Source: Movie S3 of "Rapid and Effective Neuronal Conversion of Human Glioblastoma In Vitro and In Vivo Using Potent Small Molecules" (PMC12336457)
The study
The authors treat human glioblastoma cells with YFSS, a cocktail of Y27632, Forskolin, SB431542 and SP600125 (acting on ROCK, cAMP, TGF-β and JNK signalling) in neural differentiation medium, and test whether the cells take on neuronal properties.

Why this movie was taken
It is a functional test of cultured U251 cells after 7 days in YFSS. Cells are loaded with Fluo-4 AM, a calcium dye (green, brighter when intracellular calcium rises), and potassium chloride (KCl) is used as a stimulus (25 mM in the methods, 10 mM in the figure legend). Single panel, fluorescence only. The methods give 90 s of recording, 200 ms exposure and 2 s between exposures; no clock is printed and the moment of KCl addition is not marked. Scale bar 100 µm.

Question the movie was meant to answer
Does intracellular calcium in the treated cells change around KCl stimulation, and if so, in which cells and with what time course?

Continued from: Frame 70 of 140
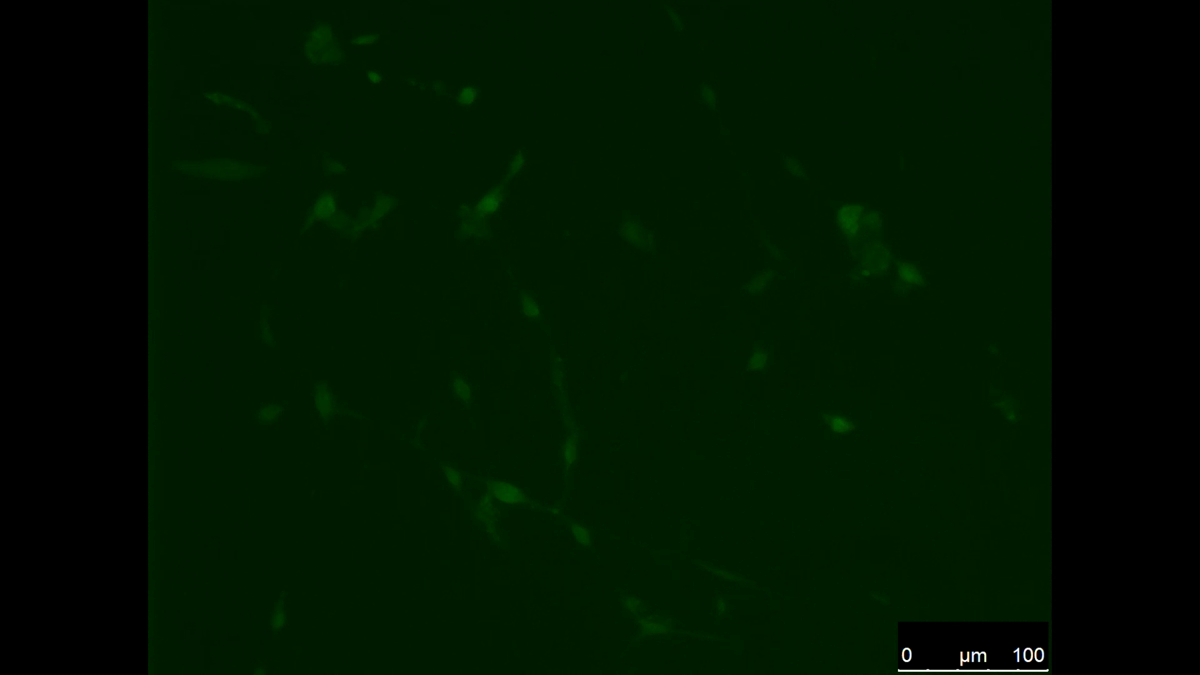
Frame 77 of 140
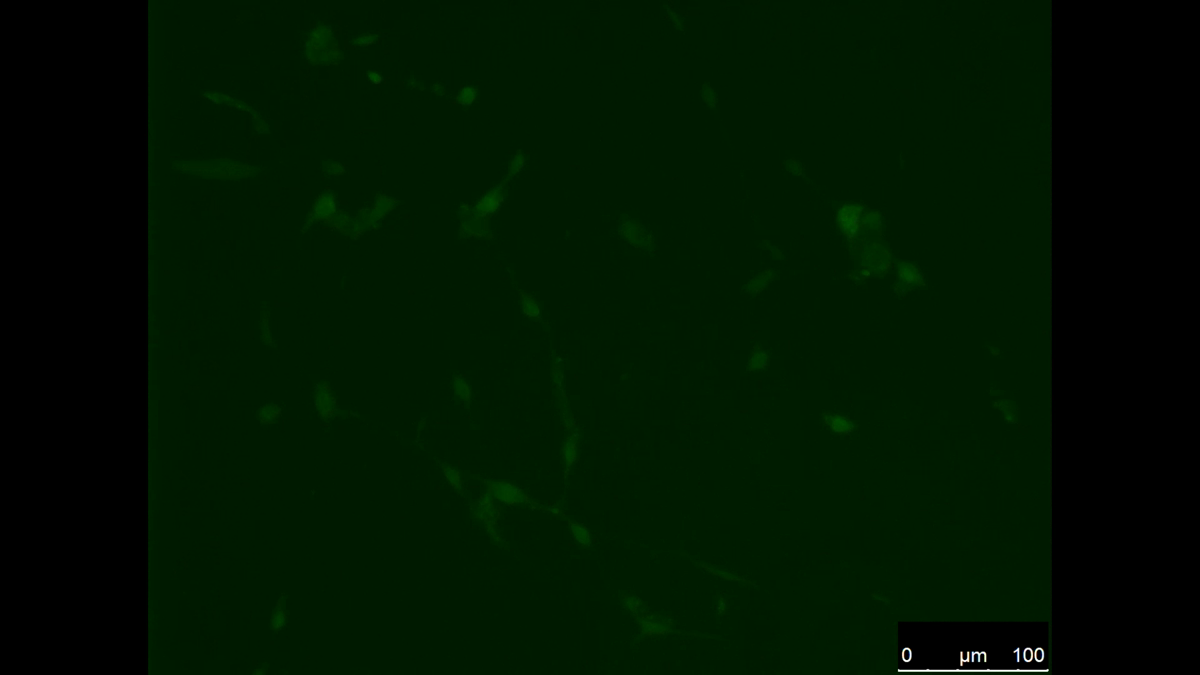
The cells probably continue to lose calcium slowly, with no second clear rise, spike or oscillation. Fluo-4 slips by roughly a fifth in the elongated pair at upper centre, the main soma of the central chain, the cell beside the right-hand cluster and the bright rounded cell at upper left, while the brightest soma in that cluster and the compact small cell at upper left barely change. The loss is gradual, and no cell leads its neighbours, so nothing suggests a signal passing along the thin extensions that join them.

If this is recovery, pumps into the ER and out of the cell still slightly outpace entry, perhaps through the few channels that have not inactivated. Total Fluo-4 per cell falls along with its peak brightness, so defocus is unlikely to explain most of it, though bleaching may add a little. At 90 s for the whole movie, this interval is about 4.5 s, only two or three exposures, too short to tell whether the decline is levelling off.

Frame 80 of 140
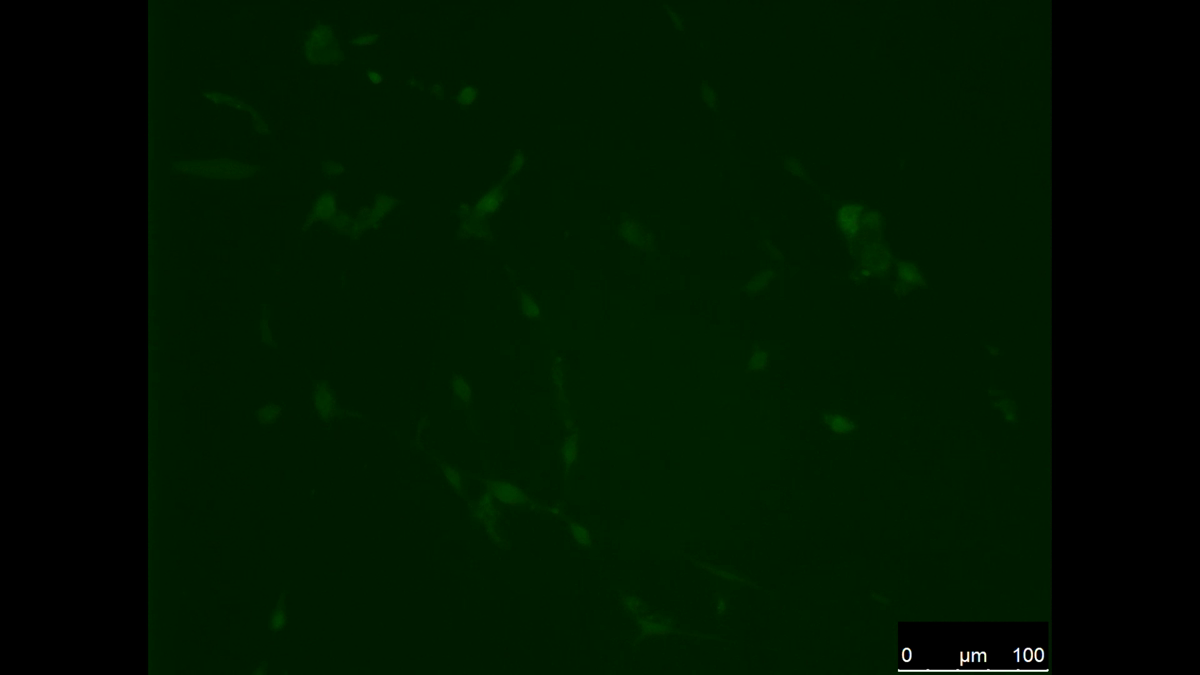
The cells show no resolvable calcium change over these three frames: Fluo-4 in the elongated pair at upper centre, the chain of spindle-shaped somata below it, the right-hand cluster and the bright isolated soma stays close to the flicker. Any clearance by pumps into the ER and out of the cell is now too slow to see clearly over about 2 s (if the movie spans 90 s), roughly one exposure, so this does not show that calcium has reached a new steady level. No cell starts a clear second rise; a lone cell at lower left is marginally brighter, but by too little to call.

The thin extensions in the central chain fade only at frame 80, just as the cell-free medium around them lightens, while their somata hold. That pairing, also seen earlier, points to compression rather than a local calcium fall or retracting processes.

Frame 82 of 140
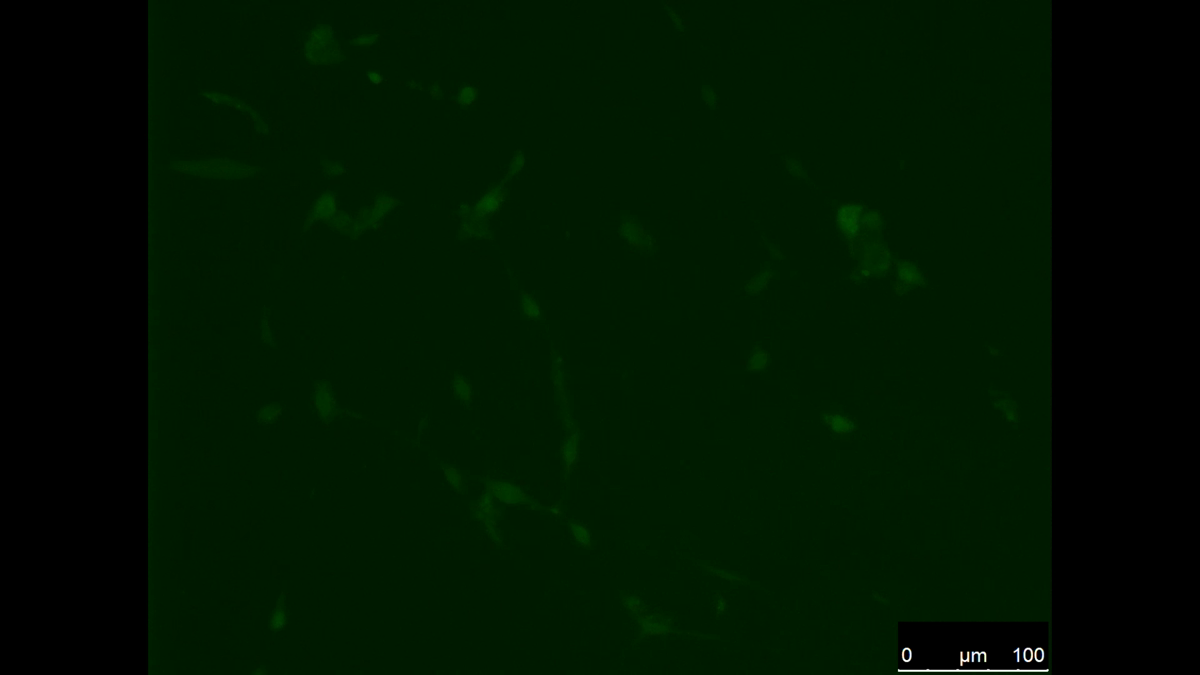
Most cells show no new calcium rise and no resolvable further fall, but the lone cell at lower left brightens by about a tenth, probably a small second calcium rise in that cell alone. Its Fluo-4 has edged up since about frame 75, in total as well as in peak brightness, while its neighbours do not follow. Elsewhere, Fluo-4 in the elongated pair at upper centre, the right-hand cluster and the bright isolated soma stays within the flicker, and the somata of the central chain are level or slightly dimmer. If pumps are still removing calcium there, they are doing so too slowly to see in just over 1 s (if the movie spans 90 s), which may include only one new exposure.

The thin extensions of the central chain, including the one reaching up toward the elongated pair, become traceable again at frame 82, just as the medium darkens. Processes cannot regrow in a second, and a calcium signal travelling along them should brighten the somata they join, which it does not. This supports the compression reading from frame 80: the cells kept these contacts throughout, though whether they carry signals remains untested.

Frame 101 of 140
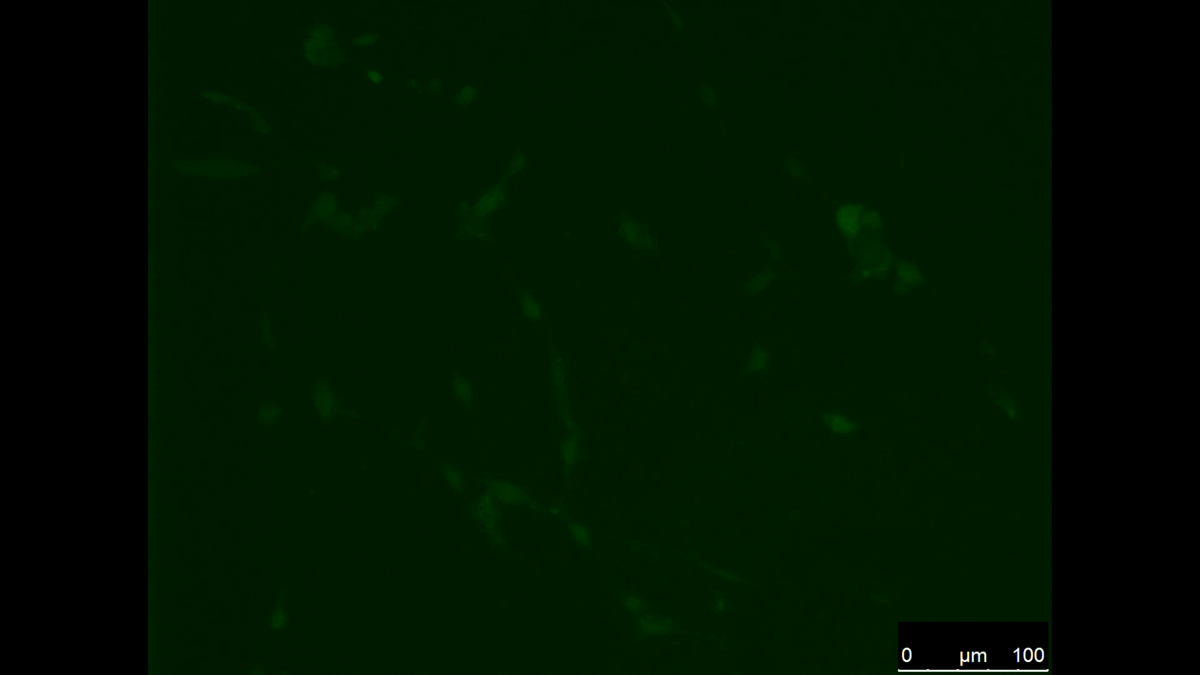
Most cells have dimmed further, with no second shared rise, spike or oscillation, so the pause around frames 80 to 82 was too short to be a new steady level. Fluo-4 falls gradually in the elongated pair at upper centre, the branched cells at left and the somata of the central chain. The bright rounded cell at upper left dims clearly, while its compact neighbour slips only slightly, as do the isolated soma on the right and the brightest cluster cell; the blurred central soma roughly holds. The small second rise in the lone cell at lower left does not last: its Fluo-4 is falling by frame 101.

Pumps into the ER and out of the cell could still be outpacing entry. But many flat cells, including the elongated pair and the cell beside the right-hand cluster, are now dimmer than when they started, and calcium need not fall below rest for that. Slow bleaching or dye loss would do it, and softer somata leave some defocus possible. This late decline is therefore weaker evidence of recovery than the earlier one. On a 90 s scale it took about 12 s.

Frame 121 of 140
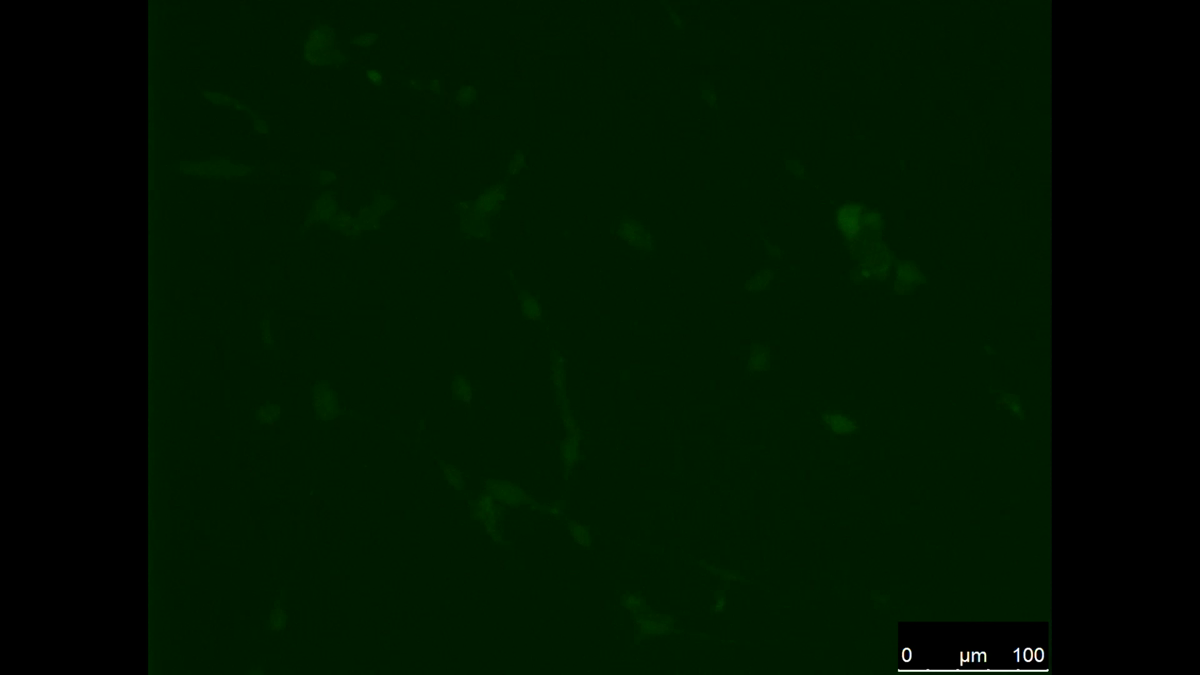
Most flat cells dim a little further, still without a second shared rise, spike or oscillation, and calcium clearance is no longer the most likely cause. Fluo-4 falls slowly, by about a quarter or more, in the elongated pair at upper centre and the branched cells at left, and by about two fifths in the lone cell at lower left, which has lost its earlier small rise. The central chain falls more modestly and the isolated soma on the right by about a tenth. The blurred central soma and the brightest cluster cell change least.

Many of these flat cells were already below their starting level, so pumps would have to be taking calcium below rest to explain the loss. Slow bleaching or dye loss is simpler, and the softening outlines of the dimming cells leave some defocus possible. A small bright spot in the right-hand cluster stays distinct, so any focal loss is uneven. This decline, about 13 s on a 90 s scale, therefore adds little proof of recovery after KCl.

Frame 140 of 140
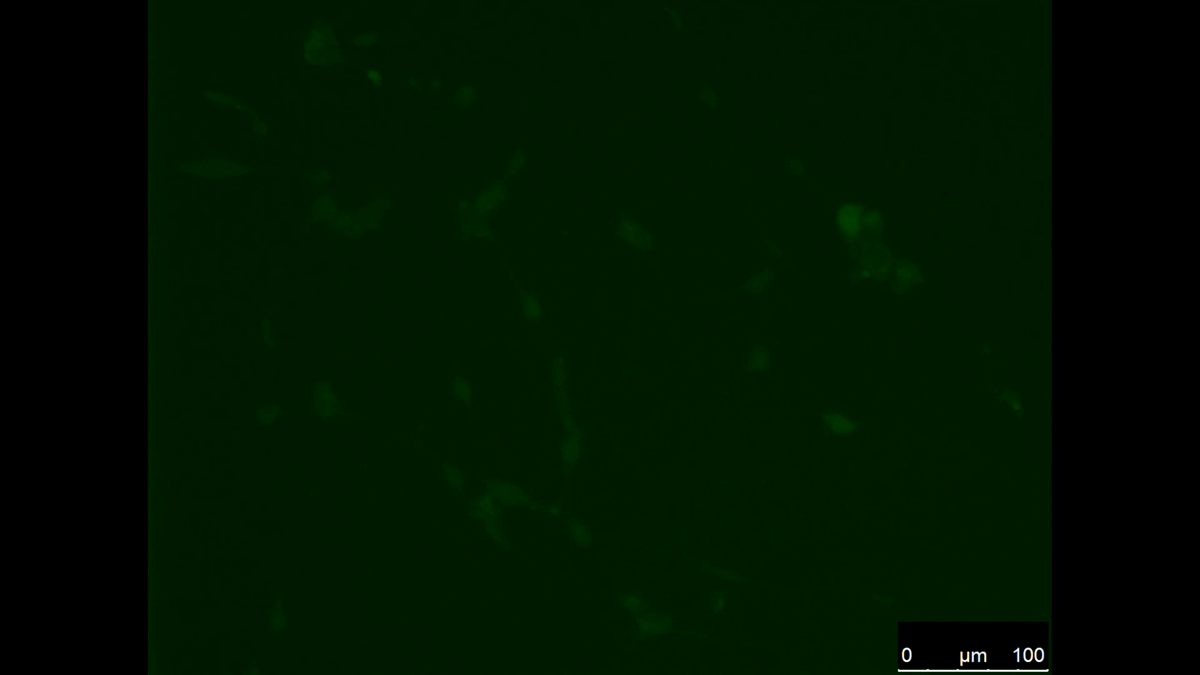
The cells end the recording quietly, with no new calcium rise, spike or oscillation. Fluo-4 slips slightly further in the elongated pair at upper centre and the branched cells at left, while the bright isolated soma on the right and the brightest cluster cell are almost level. Pumps may still be removing a little calcium, but most flat cells end at only about half to three quarters of their starting brightness, so bleaching or dye loss is the more likely cause of this slow, shallow loss.

Over the whole movie, nearly all flat cells brightened together from frame 17, climbed to a peak of about two to six times their start near frame 35, and returned to about that start by frames 70 to 80. The brightest cell of the right-hand cluster rose least, apart from a compact small cell at upper left. Total Fluo-4 per cell rose and fell with little change in cell width, so refocusing cannot explain the transient. It suits KCl-driven calcium entry and recovery, probably through voltage-gated channels, perhaps with store release. Because the stimulus is unmarked the trigger is inferred, and even a genuine response would not by itself make these glioma cells neurons.

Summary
These glioblastoma cells, probably U251, keep cytosolic calcium low by pumping it out or into the ER. KCl depolarises them, and calcium enters if they have working voltage-gated channels; Fluo-4 reports the net change. Times assume the 140 frames span 90 s. The file holds about 58 distinct exposures, so if these were really 2 s apart every time is about 30% longer.

The cells looked quiet until frame 16 (about 10 s), though compression would hide small changes, apart from loosely attached cells shifting at frame 15, one by 25 to 30 µm, probably moved by fluid. From frame 17 (about 11 s) nearly all flat cells brightened together and kept climbing to a peak near frame 35 (about 23 s), at two to six times their start. The brightest cell of the right-hand cluster stepped up about 1.6 times and then slowly fell. The lower upper-right spindle cell turned first, near frame 27 (about 17 s), and the branched pair at upper left last, near frame 42 (about 27 s). Most cells had lost half their rise by frames 50 to 60 (about 32 to 39 s) and were near their starting level by frames 70 to 80 (about 45 to 51 s). A slow fall below the start followed, with no second shared rise; one lone cell at lower left brightened again slightly around frames 75 to 85. Channel inactivation plus pumping could explain the recovery, and bleaching or dye loss probably the late fall.

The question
Largely answered for the change itself. Fluo-4 rose in nearly all treated cells, most strongly in the elongated pair at upper centre, the bright rounded cell at upper left, the central chain and the cell beside the right-hand cluster (about four to six times), and least in the brightest cluster cell and a compact small cell at upper left. It rose over about 12 s (frames 17 to 35) and fell over the next 20 to 30 s (frames 35 to 80). The cells sharpened at the onset, but their total Fluo-4 rose several-fold and then fell with little change in width, so focus is not the main cause. The companion U87 movie shows the same course: a rise over about seven exposures, then a fall to near its start.

The trigger remains inferred: KCl addition is unmarked, and neither calcium movie shows an untreated, vehicle-added or calcium-free control. In cultured neurons KCl keeps calcium raised for as long as it is applied (PMC7711227); here it fell back within tens of seconds with no wash visible. Strong channel inactivation or transient store release could give that shape, as could dilution of a local KCl addition.

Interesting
1. Recovery differs between cells: the lower upper-right spindle cell had lost half its rise by frame 47, the elongated pair by about frame 55, and the central chain and branched pair at upper left by about frames 54 to 61. They may differ in channels, pumps or depolarisation. High confidence in the difference, low in its cause. Ratiometric imaging with L-type or T-type channel blockers, then staining the same cells for neuronal markers, would test it.

2. Thin extensions link somata into a chain, yet no wave is seen passing along it: its somata reach half their rise within about one exposure of each other. A long extension from the upper spindle cell at upper right brightens and fades with its soma, so calcium probably rises in the process too. The extensions could be neurite-like, or resemble tumour microtubes; connexin-43 gap junctions link glioblastoma cells into networks (PMC11887680). High confidence in the apparent contacts, low in their function. Connexin-43 and neurite-marker staining, dye transfer and stimulation of one cell would separate these.

3. Most flat cells, including the one beside the right-hand cluster, end at about half to three quarters of their starting brightness, while the brightest cluster cell keeps about nine tenths. Uniform bleaching would not do this alone. Uneven dye loss, some defocus or faster bleaching of thin cells is likely; a true fall below resting calcium is only a guess. A no-KCl recording, a calcium-insensitive reference dye and a final ionophore calibration would tell.

